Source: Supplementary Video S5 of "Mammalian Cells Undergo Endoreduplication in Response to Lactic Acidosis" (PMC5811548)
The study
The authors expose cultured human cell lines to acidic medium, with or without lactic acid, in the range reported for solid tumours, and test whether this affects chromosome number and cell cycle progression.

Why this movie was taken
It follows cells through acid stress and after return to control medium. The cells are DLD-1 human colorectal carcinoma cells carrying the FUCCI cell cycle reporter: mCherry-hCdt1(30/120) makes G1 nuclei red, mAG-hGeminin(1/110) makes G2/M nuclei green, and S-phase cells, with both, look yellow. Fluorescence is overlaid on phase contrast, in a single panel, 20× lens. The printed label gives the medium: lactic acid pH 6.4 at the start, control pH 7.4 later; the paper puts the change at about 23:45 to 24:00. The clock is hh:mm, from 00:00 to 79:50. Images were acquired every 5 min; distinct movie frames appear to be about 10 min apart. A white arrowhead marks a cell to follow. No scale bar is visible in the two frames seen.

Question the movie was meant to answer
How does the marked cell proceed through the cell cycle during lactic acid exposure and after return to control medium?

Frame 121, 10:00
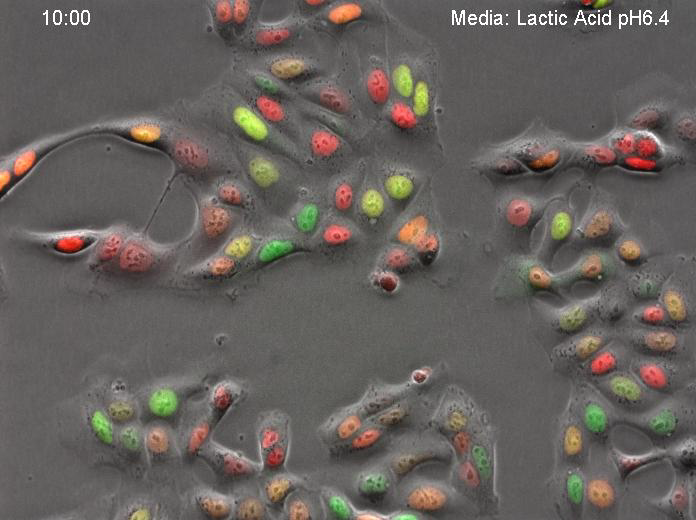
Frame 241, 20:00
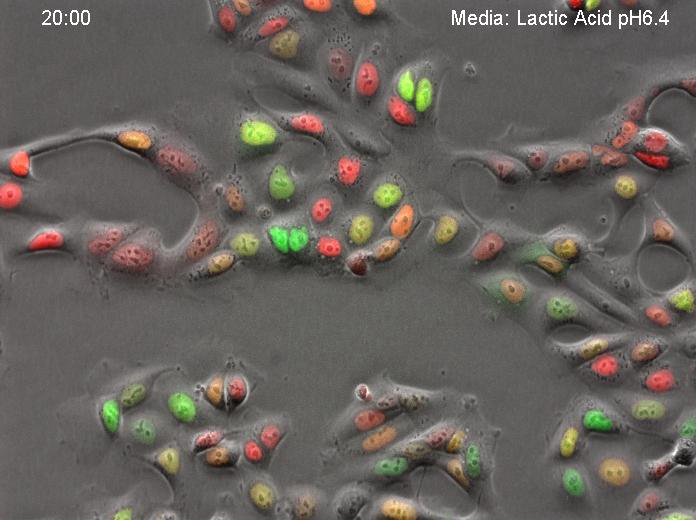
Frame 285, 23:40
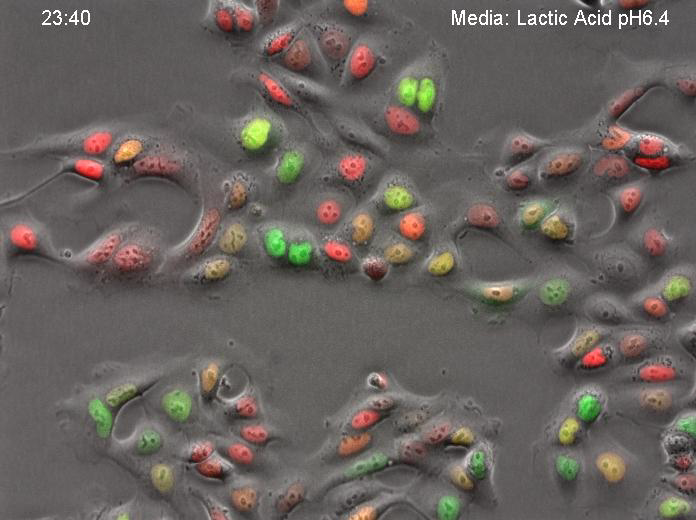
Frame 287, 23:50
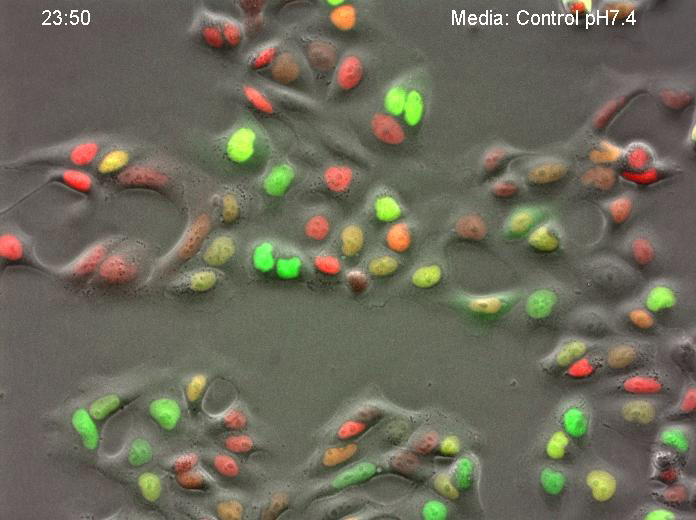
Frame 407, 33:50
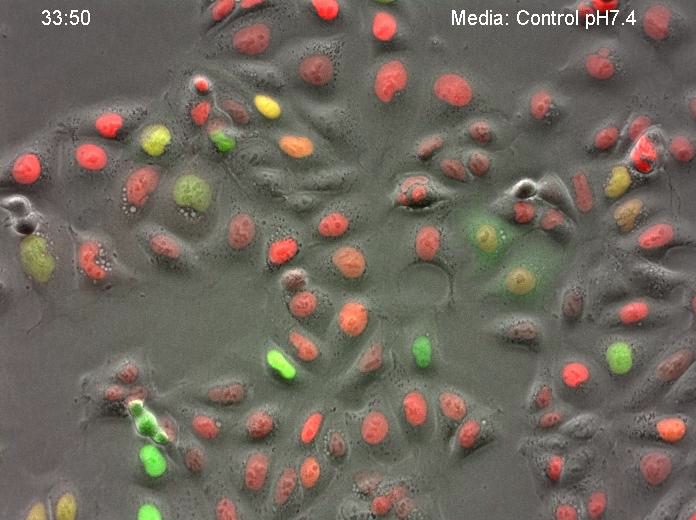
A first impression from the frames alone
Acid-exposed cells split between mitosis and bypass after acid is gone, perhaps according to whether they replicated in acid. Seen: the followed cell begins G1-like, gains Geminin in acid, is double-positive at the switch, and loses Geminin slowly at about 27:00–32:00 while undivided. Cells of the upper pair, double-positive throughout acid, divide at about 30:30–32:10 in the same medium. Bypass therefore does not require acid to be present at that moment. Inference: replication under acid may leave damage or a lasting Cdk/APC/C state that commits a cell to skip mitosis, whereas cells already in G2 are held reversibly. Only a few cells support this, and identity of the arrowed nucleus is probable. Mitotic bypass itself is known from other stresses; the possible dependence on phase at exposure is the interesting part.

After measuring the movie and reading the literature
Earlier-cycle cells more often skip division after acid
In one filmed field, 18 of 23 cells that already carried the S/G2 marker when lactic acid arrived divided later, against 4 of 13 cells that were still early in their cycle; the other 9 slipped back to a G1-like colour without dividing.

Tests missing or unfavourable first. There is no mock medium change, DNA-content, EdU, PCNA, CDK or damage readout, so cause and mechanism are untested. The second movie is not significant alone, and I withdraw my pooled p value because cells were included unevenly. Geminin slope before release did not separate fates (AUC 0.55).

The observation itself holds. The followed cell is red at acid onset, gains Geminin in acid, is double-positive at the switch, and turns red again, its ratio halved at 30.5 h, without mitosis. The upper pair, Geminin-positive from the start, divides at about 30-32 h in the same medium. The paper already reports this bypass: Fig. 4h is this cell, and Fig. 4i gives about 25% after release. I found no split by phase.

In S5, 18 of 23 cells Geminin-positive at acid onset divided; of 13 G1-like cells, 4 divided and 9 bypassed (p=0.011). Fates were read by eye, unblinded; the cut was set after seeing the data; sisters and neighbours are not independent. In S4, by an even rule, Geminin-positive cells were 6 divided to 0 bypassed and G1-like cells 3 to 3 (about p=0.18 by hand), and one bypasser that could not be traced to onset (cell 4) speaks against the trend.

So phase biases fate but does not fix it: 9 of 36 S5 cells break the rule. The ratio just before release predicts as well as the onset state (AUC 0.89 and 0.88, the latter missing two contrary cells), so acid history and progress cannot be separated.

The claim that bypass does not need acid needs narrowing. Five of 13 measured bypassers, and none of 20 dividers, had a clear ratio decline before the medium changed; one more did by eye. Seven others, the followed cell included, did not. In S3, where acid stays, double-positive nuclei fall from 32 at 16 h to 10 at 28 h as red nuclei double and the total stays level. These are population counts, but they show that release is not required.

The simplest account is a race between mitosis and exit, as in PMC10338338 (opened) for mitogen or CDK4/6 loss. What remains new is acid as a trigger, with this phase bias, in one field. Damage from replication in acid is possible but not shown. Bypassed nuclei are larger than daughters (531 v 332 px), with one small exception, which does not prove full replication.

The deciding experiment is EdU or PCNA with a CDK2 or APC/C reporter, varied acid duration, and a mock change.

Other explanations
1. Replication under acid leaves damage or a lasting state that commits to bypass (first reader): 0.2. For: 9 of 13 G1-like cells bypass; seven bypassers fell only after release. Against: 4 of 13 divide (plus 3 of 6 in S4), 5 of 23 Geminin-positive cells bypass. Damage not testable here.
2. Only progress at release matters, acid history irrelevant: not separable (AUC 0.89 v 0.88).
3. Low-Geminin orange cells never replicated and merely return to G1: open, notably for 1, 38, 55, 78. Larger nuclei (531 v 332 px) would also follow from flattening or growth; cell 93 is small.
4. Medium change or imaging stress: not excluded. The missing test is a mock medium change; Fig. 4i's control was unexposed cells. S3, with no return to control medium, argues against it as sole cause.
5. pH effect on the green reporter, bleaching or focus: explains the x1.6 step, not opposite fates of neighbours over hours.
6. Tracking or selection error: possible; unresolved cells left out of S5 (2, 16, 20, 32, 54, 58, 62, 63, 70, 94, 95; also 21 and 36, which divided but were not traced to onset).

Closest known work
PMC5811548 (source, opened): same cells and the bypass after release; no phase stratification found. PMC10338338 (opened, passages): Cornwell 2023, after loss of mitogens or CDK4/6 activity in S/G2, cells nearer mitosis divide and cells nearer S phase exit with 4N DNA and reactivated APC/C. Same rule; differs in trigger (not acid) and no acid washout. PMC5418196, PMC6156224, PMC5007458 (abstracts in search only): exit from G2 after DNA damage. Acid searches returned only the source as directly relevant. Left as new: only that fate after lactic acidosis and release leans on phase, in one field of 36 cells with weak support from a second.

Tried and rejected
Pooled S4+S5 Fisher (uneven inclusion, withdrawn). Absolute green intensity across the switch. Geminin slope over 19-23.7 h as a predictor (AUC 0.55-0.59, p=0.67 and 0.39). Nuclear area before release (AUC 0.64, p=0.18). Reading the two red nuclei at 32:00 as daughters of the followed cell. Deterministic commitment by G1 at onset (against: 29, 39, 59, 89; S4 9, 14, 17). Not done: blinded scoring, bypass rate in S1 controls, individual tracking in S3, tracking bypassers through the second cycle.

